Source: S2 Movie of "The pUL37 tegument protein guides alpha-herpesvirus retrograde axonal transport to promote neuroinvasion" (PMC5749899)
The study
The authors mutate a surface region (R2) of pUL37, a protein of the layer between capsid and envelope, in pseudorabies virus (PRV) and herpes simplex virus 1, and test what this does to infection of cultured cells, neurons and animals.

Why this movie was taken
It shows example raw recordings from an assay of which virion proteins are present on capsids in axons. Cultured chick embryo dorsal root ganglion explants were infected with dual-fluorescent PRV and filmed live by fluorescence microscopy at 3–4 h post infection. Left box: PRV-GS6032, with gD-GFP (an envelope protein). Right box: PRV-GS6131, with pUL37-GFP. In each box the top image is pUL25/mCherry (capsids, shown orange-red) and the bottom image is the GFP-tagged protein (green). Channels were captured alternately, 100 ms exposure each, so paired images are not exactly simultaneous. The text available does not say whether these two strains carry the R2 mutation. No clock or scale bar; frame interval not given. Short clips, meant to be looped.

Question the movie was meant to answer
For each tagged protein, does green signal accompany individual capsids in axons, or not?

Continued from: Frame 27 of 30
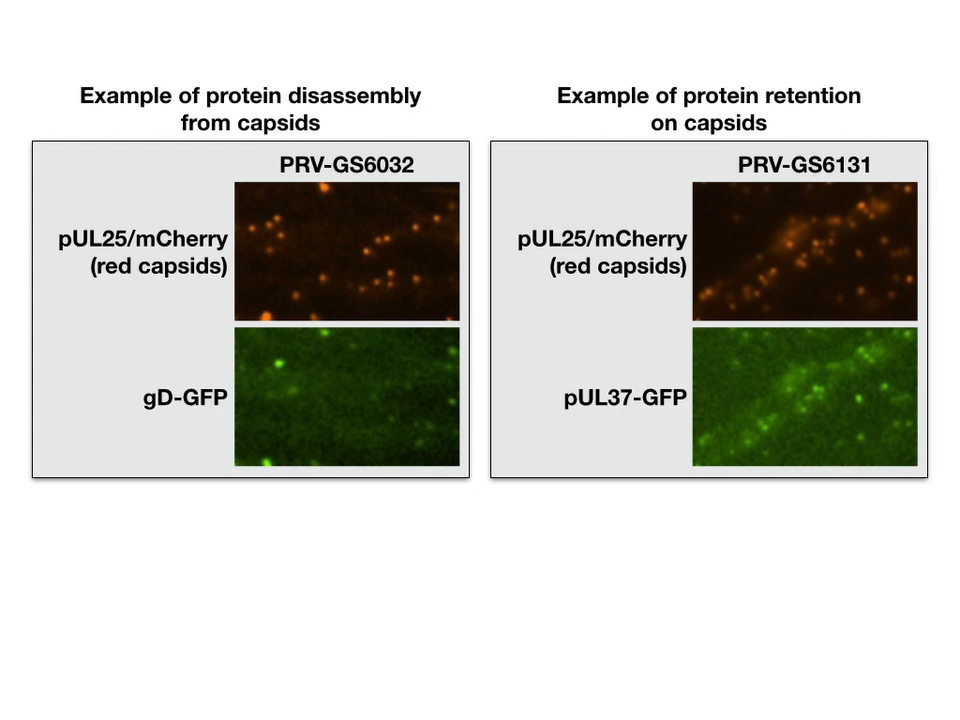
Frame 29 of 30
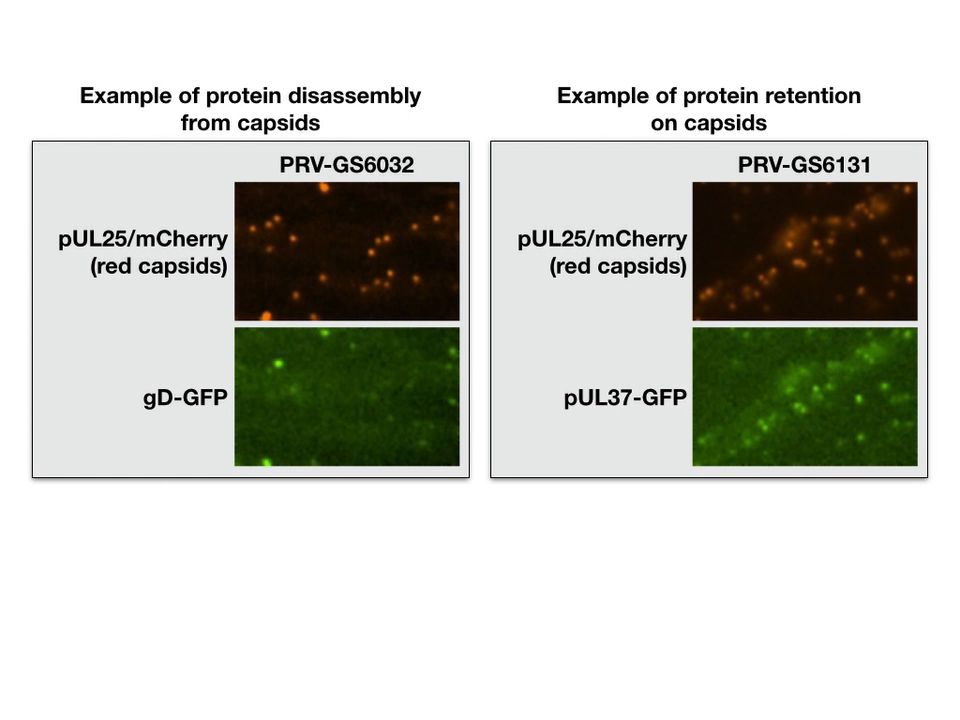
Two pUL37-labelled particles move away from the midtract cluster in opposite directions in the pUL37-GFP virus. The capsid that left down the tract advances again, slows and settles beside a parked pair, with its pUL37 spot closing up on it as it slows. On the other side, the second pUL37 spot steps steadily back up the tract and ends on a capsid position that brightens as it arrives, probably because a second capsid came with it. Movement both ways along one tract suggests that opposing motors, or microtubules of mixed polarity, serve these capsids. In the upper tract, the brightest capsid spot splits and dims and its pUL37 dims too, so particles that overlapped there have probably separated.

One capsid in the gD-GFP virus makes a short directed run. The capsid that jumped out of the cluster earlier moves farther from its neighbours in two successive steps, the second longer, while the rest of the cluster stays still. That makes motor pulling likelier than a slipped tether. The bright gD spot remains on its stationary particle. A faint gD smudge now lies close to the runner, but it was there before the capsid arrived, so it was not carried along. The trailing capsid in the upper line also edges closer to its pair, and the faint gD spot it reaches was likewise there beforehand.

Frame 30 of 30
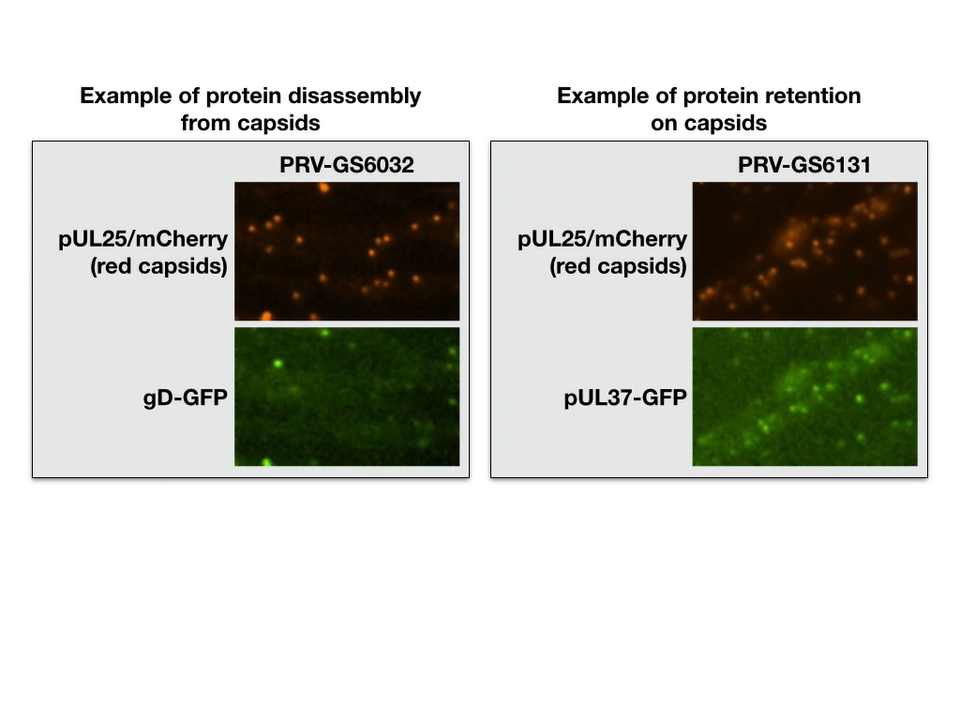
The runner in the gD-GFP virus keeps going, taking a third consecutive step outward from its cluster in the same direction, while its former neighbours and nearly every other capsid hold still. This makes processive motor pulling still more likely, although its direction relative to the ganglion, and so dynein specifically, remains unproven. The faint gD smudge it met stays behind as the capsid moves past, supporting the view that this gD lies elsewhere, perhaps in membrane, and is not aboard. This is the movie's best evidence that a moving capsid lacks detectable gD. The bright gD spot stays on its stationary particle.

In the pUL37-GFP virus, the capsid that left the midtract cluster slides a little further past the parked pair, and its pUL37 spot moves on with it, still bright. The pUL37 spot that travelled the opposite way has stopped on its capsid. Most other pairs hold. The two viruses now give matching tests: a displaced capsid has left gD behind, whereas displaced capsids keep pUL37.

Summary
Pseudorabies virus enters sensory axons by fusing its envelope with the plasma membrane. From other work, gD stays in that membrane, while pUL36 and pUL37 stay on the capsid (PMC11323796), and pUL36 recruits dynein through dynactin (PMC8906396). This clip, at 3–4 h post infection with no clock, catches mostly parked capsids, marked by pUL25/mCherry, with occasional runs.

In the gD-GFP virus, most capsids lack a distinct gD spot throughout. A few gD-bright particles stay fixed and are probably unfused virions. Two capsids near a row of neighbours shift back and forth from frame 10; one parks by frame 19, and the other leaves the cluster by frame 27 and runs outward to frame 30 without gD. A capsid in the upper line steps forward and back, then advances toward a stationary pair over frames 19–29.

In the pUL37-GFP virus, capsids crowd along an axon tract, and most keep pUL37 partners. One capsid leaves the upper tract at frames 20–22 and reaches a midtract cluster by frame 25, crossing about a fifth of the field's width with pUL37 aboard. In frames 27–30 one pUL37-bearing capsid continues down the tract, while another pUL37 spot moves back the opposite way.

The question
The movie answers this well for these two fields. gD does not accompany most capsids: frames 1, 7, 13, 23 and 30 all show numerous capsids without a distinct gD spot, and the gD signal beside the runner in frames 29–30 was already there without it. Bright gD particles show that gD is detectable when present; a few other stationary capsids have only faint gD.

pUL37 does accompany capsids. In sampled frames from 7 to 30, about 80–90% of detected capsid spots have a pUL37 spot beside them, against about 10% or fewer by chance. More tellingly, pUL37 moves with the running capsid in frames 22–25 and with the one leaving the cluster in frames 27–30. It lags slightly in motion, as alternating exposures would produce. Crowding hides whether these are one capsid or two. Neither strain's R2 status is known, so the movie cannot test R2.

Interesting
1. Capsids move both ways along the pUL37 virus's tract, and in the gD virus several step back before going forward. Two motors on each capsid, or mixed microtubule polarity, could explain it. In the paper's S1 movie, wild-type capsids make long runs mostly toward the ganglion, while R2-mutant capsids crowd and shuffle both ways; these fields look more like the latter. I am confident of the two-way motion, but the resemblance is only a hint. Strain genotypes, a marked ganglion side and dynein or kinesin inhibition would test it.

2. Several fixed gD spots have no capsid signal. They could be capsid-free light particles, which alpha-herpesviruses including this one produce (PMC5742154), or gD left in membrane after fusion. I am confident they lack a bright capsid, but unsure which they are. Gradient-purified virions and a membrane label would separate these.

3. Most capsids are parked, even those without gD or with pUL37 aboard, so carrying pUL37 is not sufficient for movement at a given moment. They may have paused, lost motor engagement or remained at the membrane. I am confident they are near-stationary within this clip, but unsure why. Longer timed recordings with microtubule labels would help.

